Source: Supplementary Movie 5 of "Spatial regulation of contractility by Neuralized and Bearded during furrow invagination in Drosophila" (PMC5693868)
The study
The authors film living early Drosophila embryos as ventral (mesoderm) cells change shape and the ventral furrow forms. They alter the E3 ubiquitin ligase Neuralized, or its inhibitors the Bearded (Brd) family proteins, which are normally expressed in the ectoderm but not the mesoderm, and compare cell behaviour.

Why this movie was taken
It shows a Brd-mutant embryo, homozygous for two deletions removing all eight Brd family genes (E(spl)-HLH genes are also deleted). White is Gap43-Cherry, a membrane marker. Red lines are computer segmentation and tracking of cell outlines; blue shading marks the tracked central mesoderm cells. Single panel, labelled "Brd". Spinning-disk confocal; outlines were segmented in one focal plane, chosen somewhat basal. The printed clock is in minutes, from -14' to 47', about 1 min per frame; time 0 is the onset of apical constriction. No scale bar is visible and embryo orientation is not labelled.

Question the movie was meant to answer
How do the shape, size and position of the ventral cells and their neighbours change over time in an embryo lacking Brd?

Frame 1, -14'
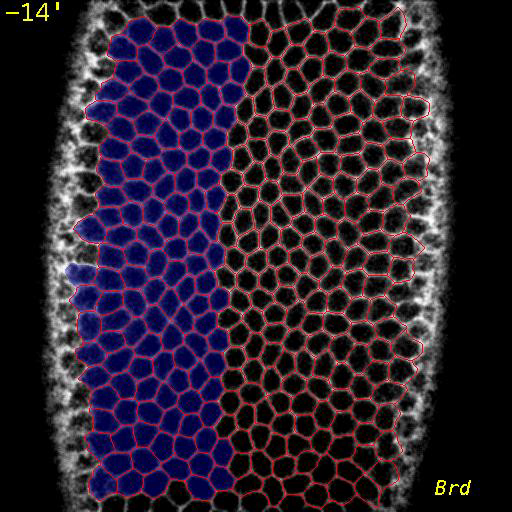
The tissue is the early embryo's single-layered epithelium, whose tall cells surround the yolk. Ventral cells expressing Twist and Snail are fated to become mesoderm. In normal embryos, they recruit Rho-driven actomyosin to their apical surfaces, constrict, and fold inward as the ventral furrow, while neighbouring ectoderm shifts ventrally to let them in. Brd proteins normally restrain Neuralized in the ectoderm, leaving it active in the mesoderm. Without them, Neuralized should be active in both, so this embryo tests whether that regional difference matters for folding. Ectopic Neuralized activity might make ectoderm contract or resist stretching; the missing E(spl)-HLH genes are a caveat.

Fourteen minutes before constriction, the sheet is still mechanically quiet. Gap43-Cherry outlines closely packed, mostly rounded polygonal cells, and the shaded cells look much like their unshaded neighbours, with no furrow or band of narrowed or stretched cells. The shading covers only the central mesoderm. In normal embryos apical myosin is graded over about seven rows on each side of the midline (PMC9187723), more rows than are shaded here, so the first few unshaded rows are probably lateral mesoderm, with true ectoderm farther out. Cellularization is probably finishing. The shaded mesoderm lies toward one flank, so the embryo is probably rolled and one side is sampled more fully. Because outlines come from a somewhat basal plane, they cannot report apical area directly, and the larger profiles near the flanks may partly reflect oblique sectioning of the curved sheet.

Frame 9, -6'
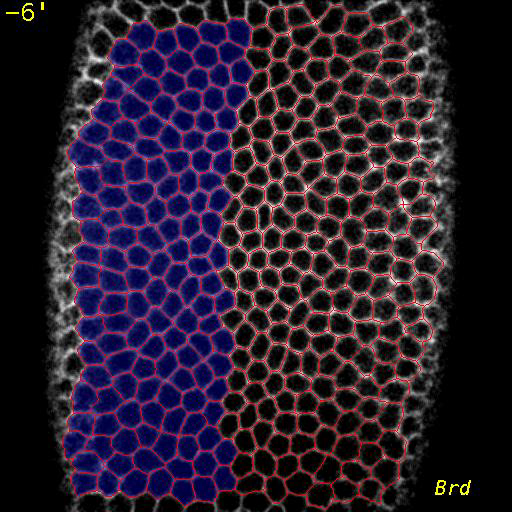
The epithelium remains in its quiet pre-constriction state: six minutes before onset, mesoderm cells still have compact, rounded-polygonal profiles, and their border with the unshaded cells stays nearly straight, with only a slight drift. Cells in the middle of the sheet largely keep their shapes and neighbours, so neither a furrow nor a coordinated pull on the ectoderm has begun.

The main change is at the flanks, where Gap43-Cherry gradually resolves separate cell outlines in what had been a blurred margin, and tracking reaches further out. Probably the lateral membranes are finishing their inward growth as cellularization ends, although a small change in focal depth or embryo tilt would look similar, so this is not evidence that cells are spreading.

If Neuralized is already overactive in the ectoderm, it has not caused visible early contraction at this level. Because the outlines lie below the apical surface, the cells could still be assembling apical actomyosin unseen.

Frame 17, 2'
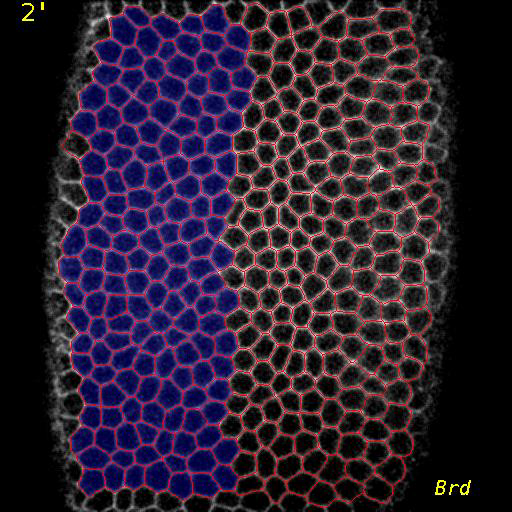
The embryo has just passed the onset of apical constriction, yet the sheet at this depth has hardly responded. Two minutes in, the mesoderm cells remain compact polygons, the mesoderm band has not narrowed, and its border with the unshaded cells sits almost where it was. Neighbouring cells show no consistent stretching toward the mesoderm, so little tissue-scale pull has yet reached this level.

Some lag is expected, because the first constrictions are pulsed, unsynchronised and confined to the apical surface, and with cell volume roughly conserved, deeper profiles need not shrink early. But this embryo already looks late: in the study's wild-type embryo on the same clock (Supplementary Movie 1), the tracked mesoderm has lost about a fifth of its area by 2'. The constriction that sets time zero is therefore probably happening above this plane, but it is slow to become collective here. A slightly deeper section would exaggerate the difference.

Gap43-Cherry now resolves flank outlines more cleanly, consistent with maturing lateral membranes or a small focal shift. It is too soon to tell whether the Brd-less ectoderm resists the coming pull.

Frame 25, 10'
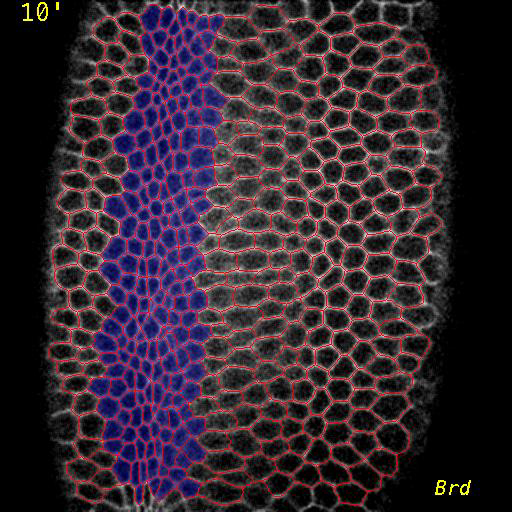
Apical constriction has become a tissue-scale contraction. Mesoderm cells shrink strongly at this depth, slowly until about 5' and then quickly, and the band narrows to roughly 60% of its earlier width while the tissue shortens only about a tenth along the embryo. Midline cells become smallest, and many are drawn out along the band, whereas cells at its edges stay larger. That gradient fits normal mesoderm, where Twist-dependent actomyosin activity is strongest centrally. A companion recording of this same embryo with MyoII-GFP (Supplementary Movie 8) shows myosin foci appearing in the mesoderm by about 4' and strengthening to 10'. The mesoderm motor therefore works without Brd, but its effect is late: wild-type mesoderm halves by about 5' and has left the surface by 10' (Supplementary Movie 1).

The neighbouring cells yield. From about 6–7', rows beside the shaded mesoderm stretch toward it, while cells farther away stay rounded, so the pull is fading with distance. These nearest rows are probably lateral mesoderm, which normally stretches too, so their yielding says little about the ectoderm beyond. On the nearer flank, whole rows shift ventrally into view. Gap43-Cherry haze inside the stretched cells suggests that their apical membrane is sinking toward the focal plane, so part of their shape change may reflect a more apical section. The mesoderm remains exposed, with no closed furrow.

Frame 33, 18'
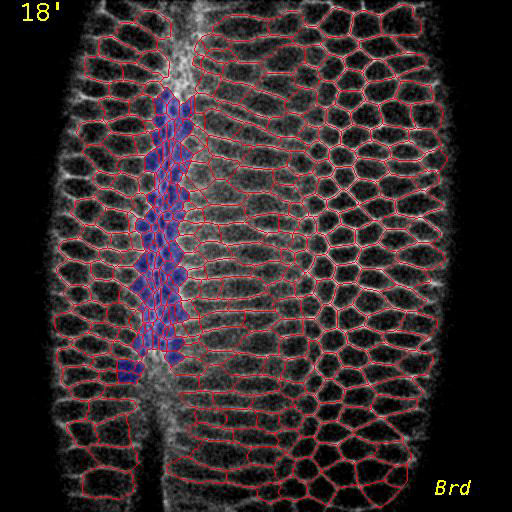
The mesoderm is starting to turn constriction into folding, from the ends inward. From about 15', tracked mesoderm cells drop out of this plane at one end, where a dark open groove appears. By 17–18' the other end follows, with dense Gap43-Cherry haze, probably sinking apical membranes cut at a glancing angle. Between them the mesoderm keeps narrowing steadily, to under half its 10' width, but remains exposed as small, crowded cells. Lost tracking exaggerates that narrowing.

The neighbours continue to yield. About four rows are now drawn out toward the midline on the better-sampled flank, and they end at a belt of small, rounded cells. Added to the shaded rows, they roughly make up the normal mesoderm's width, so the stretched rows are probably lateral mesoderm and the belt may lie near the mesoderm–ectoderm border. The polygons beyond do not hold still: both flanks have moved about one and a half cell diameters toward the midline since 10', and only some of the outermost cells lengthen. The ectoderm is therefore supplying the inward movement mainly by moving ventrally as a sheet.

The wild-type mesoderm has left the surface by 10' (Supplementary Movie 1), so this furrow is clearly late. Ectopic Neuralized could be making the ectoderm resist the pull, but MyoII in the same embryo's ectoderm (Supplementary Movie 8) has hardly risen on the better-sampled flank at this depth, so the cause remains a guess.

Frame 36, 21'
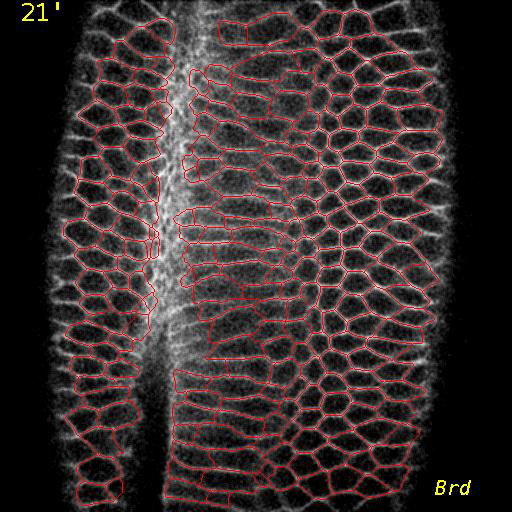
The mesoderm's constricted apical surface is now sinking through the imaged plane along most of its length. Where tracked cells lay at 18', dense Gap43-Cherry forms a narrow strip with a fine mesh, probably tiny, crowded apices whose membrane has piled up as they shrank. All mesoderm tracking stops by 19', but this marks the limit of segmentation: the strip persists, so the cells have not been swallowed in a minute.

Folding spreads, but more slowly. The dark groove lengthens from one end toward the centre, mostly in the first minute, and its lip sharpens as the epithelium bends inward. The central strip narrows only modestly and stays open, at a time when the wild-type furrow has long closed over most of its length (Supplementary Movie 1). Whether this is delay or failure cannot be told yet.

Neighbouring rows stay stretched toward the furrow, and the belt of small, rounded cells persists beyond them. The whole flank still advances, by more than half a cell diameter in these three minutes, so the sheet has not stopped feeding inward. Some outer cells are drawn out too. Ectodermal tension could be slowing closure, but a weakened mesodermal pull or loss of E(spl)-HLH genes remains possible.

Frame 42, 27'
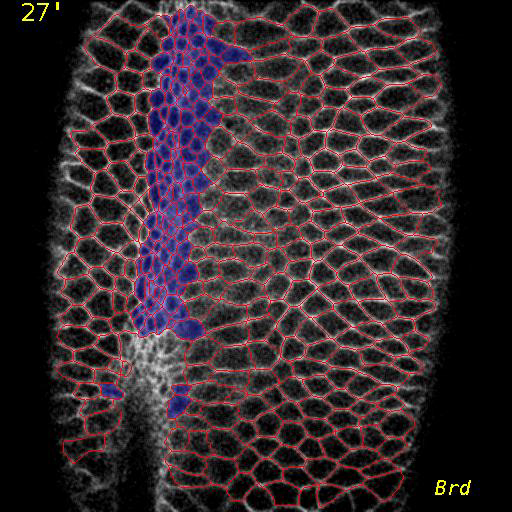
The furrow is backing out: the mesoderm is returning to the surface instead of sinking further. The groove stops advancing around 21–23', then its tip retreats toward the end where it began; about half of that retreat is the surrounding tissue carrying it along. As the strip broadens, especially from 24' on, Gap43-Cherry haze gives way to separate cell outlines. Tracking resumes abruptly at 25', but the mesoderm's widening by 27' is visible in the membranes themselves, with many cells still small.

The flanks do not spring back. The better-sampled flank keeps moving toward the midline at about its earlier speed, a quarter of a cell diameter a minute, while the midline re-expands. Neighbouring cells between the two shorten and become rounder, so they are being squeezed as well as released from stretch. A focal shift alone would not easily explain these linked changes.

A second movement has begun on that flank. From about 22' its cells slide toward the groove end, faster the nearer they lie to it, lengthening the tissue by 1–2% a minute, probably early germband extension; some outer cells become oblique and diamond-shaped.

In the MyoII-GFP recording of this same embryo (Supplementary Movie 8), mesoderm myosin stays strong as the cells reappear, while ectodermal foci rise only gradually. Loss of the mesodermal motor is therefore an unlikely cause. Probably rising ectodermal tension overcame a shallow, late fold, but no force is measured.

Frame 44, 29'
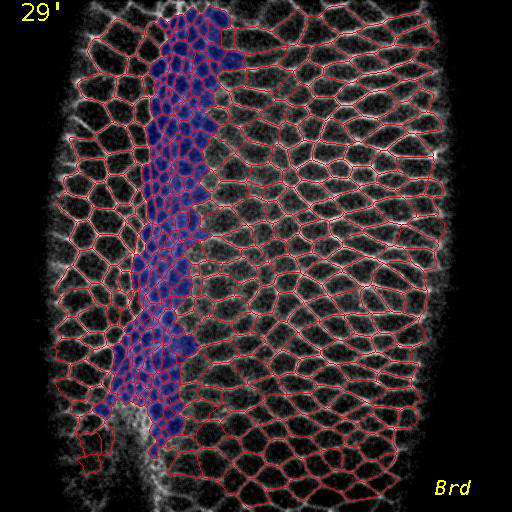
The failed furrow keeps unfolding while the lengthwise movement of the ectoderm speeds up, as expected of early germband extension. Beside the groove, mesoderm that was Gap43-Cherry haze at 27' separates into small cell outlines, mostly within the first minute, and the groove's tip withdraws further toward its end. Elsewhere the mesoderm band barely widens, so recovery is now concentrated where it had sunk deepest. The cells remain small, so constriction has not been fully undone.

Ectoderm on the better-sampled flank shifts toward the midline and toward the groove end. This lengthwise shift grows about twofold along the field toward that end, so the tissue is stretching along the embryo and not simply drifting, although it carries the groove along and exaggerates its retreat. In normal embryos, such convergence and extension moves tissue posteriorly, so the groove end is probably posterior. Neighbouring cells become rounder between the converging ectoderm and the still-exposed mesoderm, so crowding probably shapes them as much as lost stretch.

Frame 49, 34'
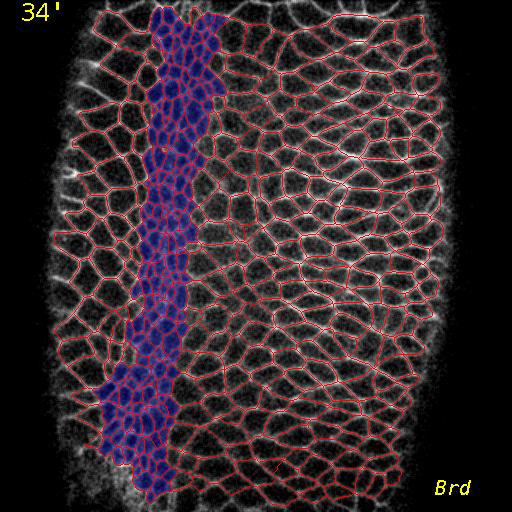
The germband is now extending with the mesoderm still on the embryo's surface. Mesoderm and ectoderm shift together toward the groove end, by roughly twice as much near that end as at the other, so the tissue is lengthening and not just drifting. The mesoderm band narrows slightly as it lengthens, unlike its earlier constriction: its cells stay small but clearly outlined, with no renewed Gap43-Cherry haze or sinking, so invagination has not restarted.

The groove is mostly carried toward the edge of view. Mesoderm also fills the notch at its tip, mainly by about 32', suggesting a last bit of unfolding.

On the better-sampled flank, ectoderm cells edge toward the midline. Farther out they become more crowded and often elongated across the embryo, with changing contacts. Planar-polarised myosin normally drives such intercalation. In this same embryo, MyoII-GFP (Supplementary Movie 8) now rises in the ectoderm both as foci over the cell apices and as strings along contacts running across the embryo, so apical contraction and polarised contacts probably act together. Extension does not require an internalised mesoderm, as twist mutants also show (PMC11081494); the mesoderm may be stretched passively or rearrange itself.

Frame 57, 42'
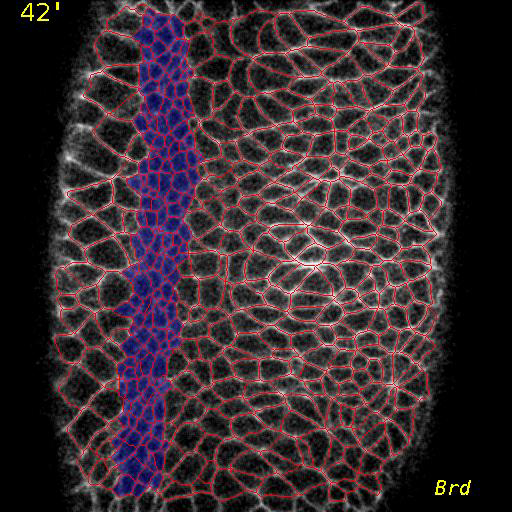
Germband extension continues with the mesoderm still riding on the surface as part of the sheet. Mesoderm near the presumed posterior end moves furthest, carrying its broad end and the last Gap43-Cherry haze of the groove out of view, mostly by 38–39'. Mesoderm nearer the other end follows more slowly, so the tissue is still lengthening, by roughly 1.5–2% a minute. The band straightens but barely narrows along its middle, staying about a third of its starting width, and its cells stay small and sharply outlined: constriction is only partly undone, and no second folding attempt begins. In this same embryo, MyoII-GFP (Supplementary Movie 8) stays concentrated as bright apical spots in these cells, so active contraction probably helps keep them small.

The ectoderm changes most. On the better-sampled flank, rows of cells elongated across the embryo break up into an irregular mix of smaller, rounder and differently oriented cells, with short contacts and vertices where several cells meet. This looks like contact shrinkage and rosette-type intercalation. Ectodermal MyoII keeps rising in the same embryo, on cell apices as well as on contacts across the embryo, so some cells may be shrinking apically; shear or a local focal change could also contribute. The Brd-less ectoderm can therefore still remodel its contacts, even though the mesoderm failed to internalise.

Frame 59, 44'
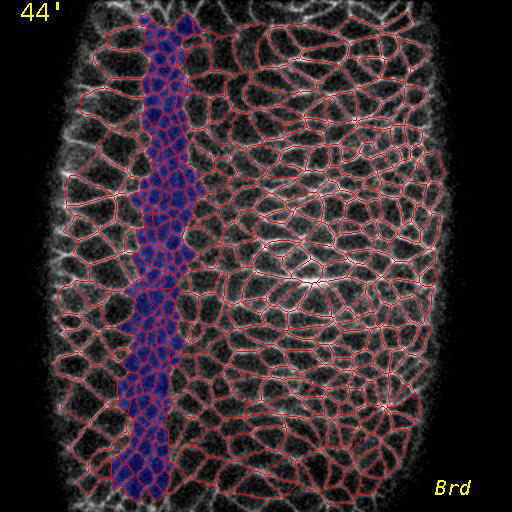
Germband extension continues but is slowing, and the mesoderm stays on the surface as part of the moving sheet. Tissue near the presumed posterior end moves at about two-thirds of its mean speed over the previous eight minutes. The mesoderm band keeps roughly the same width, and its cells remain small and sharply outlined. With no haze or sinking, there is no sign of renewed invagination. Ectoderm near the presumed posterior end still moves somewhat further than ectoderm near the other end, so the tissue is still lengthening.

The clearest change is in the better-sampled ectoderm, where several wedge-shaped cells meet one short, Gap43-Cherry-rich contact running across the embryo, while the cell on its other side flattens. In this same embryo, MyoII-GFP (Supplementary Movie 8) runs through this place as a bright line that continues over several cells on either side, so the contact is probably part of a multicellular actomyosin line. The membrane could also be pleating there or dipping through the focal plane.

A rosette-like vertex further out travels with the tissue without resolving, and many neighbours remain elongated across the embryo. Contact remodelling is therefore active but incomplete over these two minutes.

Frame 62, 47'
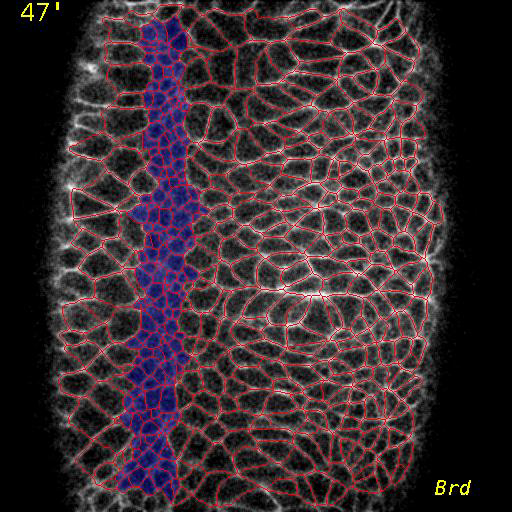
Germband extension has nearly stalled in this view, with the mesoderm still riding on the surface. The whole sheet glides less than a cell diameter toward the presumed posterior end in three minutes, almost equally at both ends, so it now drifts more than it lengthens. The mesoderm band keeps its width and its small, sharply outlined cells, and no haze or sinking signals a second attempt at folding.

In the better-sampled ectoderm, the short Gap43-Cherry-rich contact lengthens into a nearly straight line across several cells, while cells on its posterior side fan out along it. MyoII-GFP in this same embryo (Supplementary Movie 8) is enriched along the line, from near the mesoderm to the outer flank, which supports an actomyosin cable like those at parasegment boundaries in normal embryos. A shallow transverse crease could accompany it: haze in the adjoining cells fits obliquely cut membranes.

Thus by 47' the Brd-less embryo has constricted its mesoderm and lengthened its germband, yet failed to complete internalisation here. The movie alone cannot say which tissue is responsible, but in the study's Brd mutant expressing a MyoII phosphatase in the ectoderm (Supplementary Movie 10), the furrow closes and stays closed. Excess ectodermal contractility is therefore the likelier culprit.

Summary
The ventral mesoderm normally contracts its apical surface through Rho-driven actomyosin, folding inward if neighbouring ectoderm yields. Without Brd proteins, Neuralized should be active in both tissues. From -14' to about 2', cells kept similar compact profiles at this basal level, already late compared with the study's wild type. By 10' the mesoderm had shrunk strongly, most at the midline, and adjacent rows, probably lateral mesoderm, had stretched toward it; wild-type mesoderm had left the surface by then. Folding began from the ends at 15–18' as both flanks moved ventrally, and by 21' dense Gap43-Cherry marked crowded apices sinking through the plane. The groove stalled at 21–23' and then retreated; mesoderm cells reappeared by 27–29', still small. The flanks did not spring back: they kept converging, so neighbouring cells shortened between them and the widening midline. From about 22' the sheet also lengthened, probably as germband extension, carrying the exposed mesoderm with it and almost stopping after 44'. By 42–47' lateral ectoderm had become an irregular mix of cell shapes and orientations. The mesoderm remained at the surface at 47'.

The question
This movie answers the descriptive question largely, but the mechanism only partly. Mesoderm cells shrink and the band narrows (-14' versus 10'), while the nearest unshaded rows stretch and the ectoderm shifts ventrally. The mesoderm partly sinks (18–21'), then returns (27–29'), and stays exposed as small cells while the tissue extends. Brd loss therefore leaves constriction working, though slower than in wild type, but is associated with failed internalisation. The basal section cannot measure apical area or fold depth, tracking lapses during the deepest sinking, and one flank is poorly sampled. Companion movies help: in this same embryo, MyoII-GFP stays strong in the mesoderm through unfolding and rises in the ectoderm, mostly from about 25' (Supplementary Movie 8), and a MyoII phosphatase in Brd-mutant ectoderm keeps the furrow closed (Supplementary Movie 10). That points to ectodermal contractility. Force was not measured, and the part played by E(spl)-HLH loss is not separated.

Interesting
1. The fold reverses (21–29') while the mesoderm still holds strong myosin. In other work, inhibiting actomyosin undoes folding only before a transitional stage (PMC8896829), so this fold may have been late and too shallow when ectodermal tension rose. I am sure of the reversal and fairly unsure of the timing argument, because ectodermal myosin is only weakly raised when retreat starts. Cross-sections of fold depth, and laser cuts in the flanking ectoderm at 20', would test it: release should rescue folding if ectoderm resists.

2. Mesoderm cells stay small after unfolding and move with the extending sheet (34–47'). The same embryo's MyoII stays bright on their apices, so they probably remain contracted, though squeezing by converging ectoderm could add to this. Whether mesoderm cells also intercalate is uncertain. Full-volume segmentation, neighbour-exchange tracking and recoil after cutting would distinguish these.

3. A straight, Gap43-Cherry-rich line forms across several ectoderm cells by 47', and it is MyoII-rich in the same embryo. It is probably a parasegment-like actomyosin cable, perhaps with a shallow crease. I am confident of the line and its myosin, but not of its position in the segment pattern. A segment marker, plus z-stacks, would decide.

